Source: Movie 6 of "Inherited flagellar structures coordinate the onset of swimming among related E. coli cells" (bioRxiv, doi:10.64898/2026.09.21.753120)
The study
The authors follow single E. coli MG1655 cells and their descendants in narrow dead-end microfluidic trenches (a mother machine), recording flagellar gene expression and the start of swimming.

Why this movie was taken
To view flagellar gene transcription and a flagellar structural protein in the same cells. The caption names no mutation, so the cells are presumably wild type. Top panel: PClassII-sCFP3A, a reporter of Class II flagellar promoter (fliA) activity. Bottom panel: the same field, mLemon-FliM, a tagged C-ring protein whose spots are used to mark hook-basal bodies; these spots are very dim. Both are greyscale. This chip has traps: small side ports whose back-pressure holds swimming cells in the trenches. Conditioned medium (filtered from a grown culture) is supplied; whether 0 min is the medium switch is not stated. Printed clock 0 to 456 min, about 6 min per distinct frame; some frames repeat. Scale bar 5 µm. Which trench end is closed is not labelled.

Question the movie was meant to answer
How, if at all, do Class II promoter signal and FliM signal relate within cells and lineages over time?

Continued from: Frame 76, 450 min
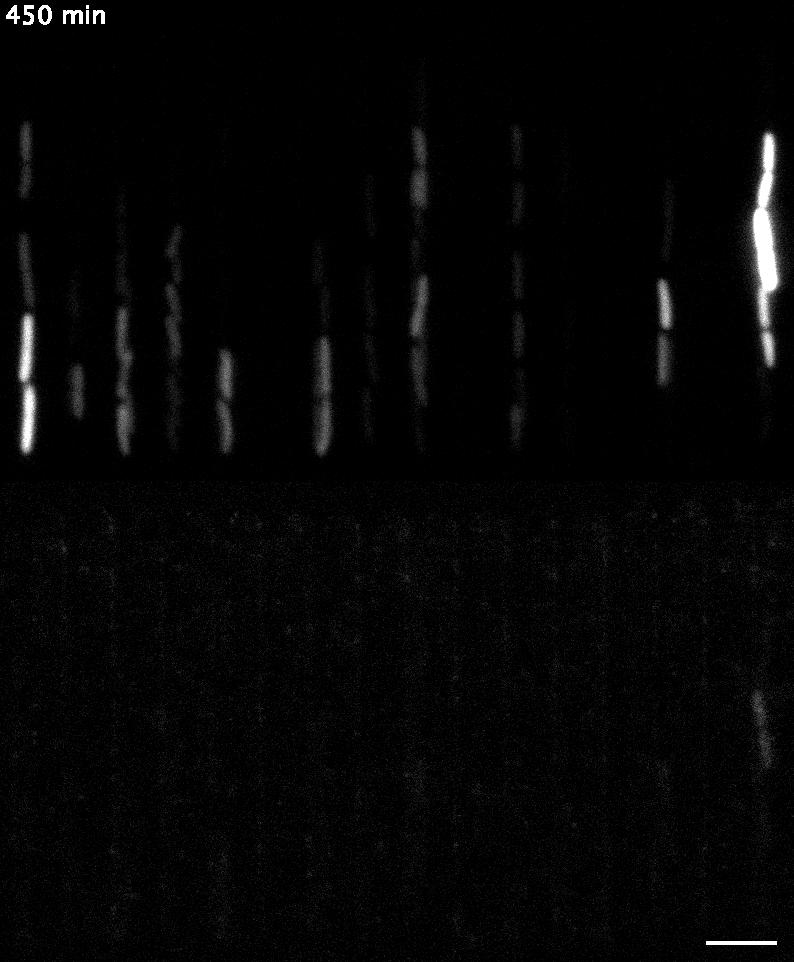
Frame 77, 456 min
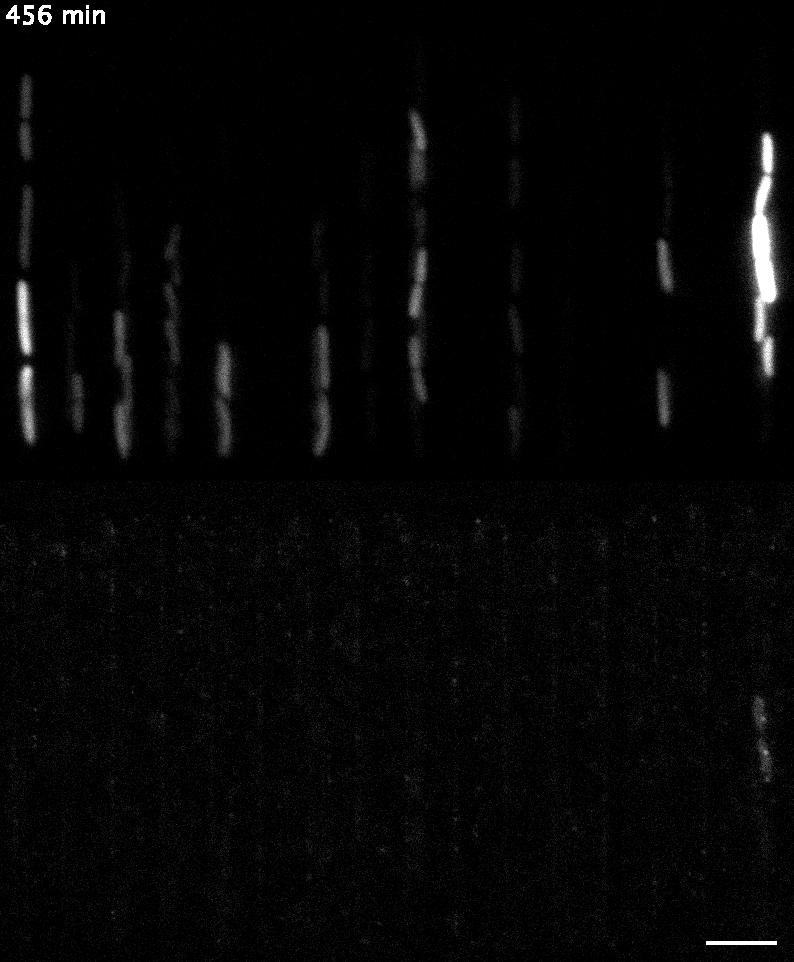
FliM is now divided between the two halves of the strongest Class II cell. It lengthens only slightly, to about 6 µm, but its mLemon-FliM falls to roughly a third near mid-cell, deepening the dip of the last interval and matching a slight waist in the saturated PClassII-sCFP3A. It is probably dividing and sharing FliM between daughters. The halves look fairly even inside, so early C-rings remain plausible but uncountable.

In the nearest lit trench, touching Class II-positive sisters each move nearly 3 µm in opposite directions, without visible FliM. Growth of unseen cells between them is too slow to open a gap of over 5 µm in 6 min; motility, or a dark cell slipping between them, is plausible, with flow as the alternative.

Elsewhere, two moderate cells now look like constricted pairs. So far, FliM has been strongest where Class II signal is strongest and has risen with it during bursts, so the relation looks graded. It is not perfect: some sisters with similar CFP differ about twofold, and some cells keep high CFP after their FliM has faded.

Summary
Each E. coli lineage switches its Class II flagellar promoters on and off in its own pulses, probably through fluctuating FlhDC activity, while neighbouring trenches stay dark. At 0 min only a few trenches hold PClassII-sCFP3A-positive cells. By 210 min some lineages contain intense and dim relatives side by side. New bursts continue past 456 min, to the end of the footage at 630 min. During a burst, CFP synthesis outpaces growth and daughters inherit the reporter; afterwards it dilutes over divisions, sometimes before a second pulse.

mLemon-FliM rises with the strongest bursts, first as haze and then as grains that may be early C-rings. It is clearest in a departing cell at 12 min, a dividing riser at 126–138 min, one split lineage at 186–240 min, closed-end sisters at 336–390 min, a last lineage from 402 min and another single cell at 600–630 min. Most of these cells left within one interval, by 18, 144, 246, 396 and 480 min. Some cells also reversed inward against growth. Swimming is plausible, but 6-min sampling cannot separate it from flow.

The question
The movie supports a positive, graded relation. Apart from the filament present from 0 min, probably autofluorescent or sick, cells with more Class II signal carry more FliM (rank correlation about 0.6 across cell outlines, which are not independent). Bright cells clip, so sisters that look equal can differ: at 234 min and 426 min the FliM-rich sister also had the much broader CFP glow. FliM onset shows no clear lag at 6-min sampling: in the closed-end riser both signals climb from 318 to 336 min. FliM then rises further to 354 min, with grains by 342–348 min.

The coupling is not rigid. Sisters with similar CFP differed about twofold in FliM at 210 min and 1.5-fold at 360–384 min. In sampled cells of similar, unsaturated CFP, those in a fresh burst held about twice the FliM of steady or fading ones, as if FliM follows recent synthesis while CFP also records the past; bleaching could contribute. These mismatches and the uneven grains argue against pure bleed-through. So does a companion movie in which FliM brightens while a Class III CFP reporter is still nearly dark. Clipping and dim FliM still prevent basal-body counts or a test of linearity.

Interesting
Sisters born with matched signals diverge in both reporters within about 20 min (408–426 min). In the split lineage, FliM differed before CFP did (210, then 222 min). FliM is often strongest toward the closed-end-facing pole (234, 354, 426 min). Burst length, or partitioning of FlhDC or basal bodies, perhaps by pole age, could differ between sisters. Confidence is moderate for divergence and low for cause. Unsaturated CFP, z-stacks, pole-age tracking and a CFP-only strain would test this.

FliM-bearing cells sometimes lengthen without dividing: the closed-end sisters grew from 6.5 to 10.6 µm together, and at 450 min the FliM-rich sister stayed undivided after its sister split, becoming two cells by 474 min. Flagellar building might delay division, but larger cells may simply contain more FliM. Confidence is low. Comparing division size and timing across many lineages, and in a strain lacking FlhDC, would help.

FliM-bearing groups repeatedly left abruptly, so the trench may selectively lose its motile cells and under-represent late assembly. Confidence is moderate for the losses but low for swimming as their cause. Fast imaging, flow tracer beads and a paralysed ΔmotA strain would distinguish swimming from flow.

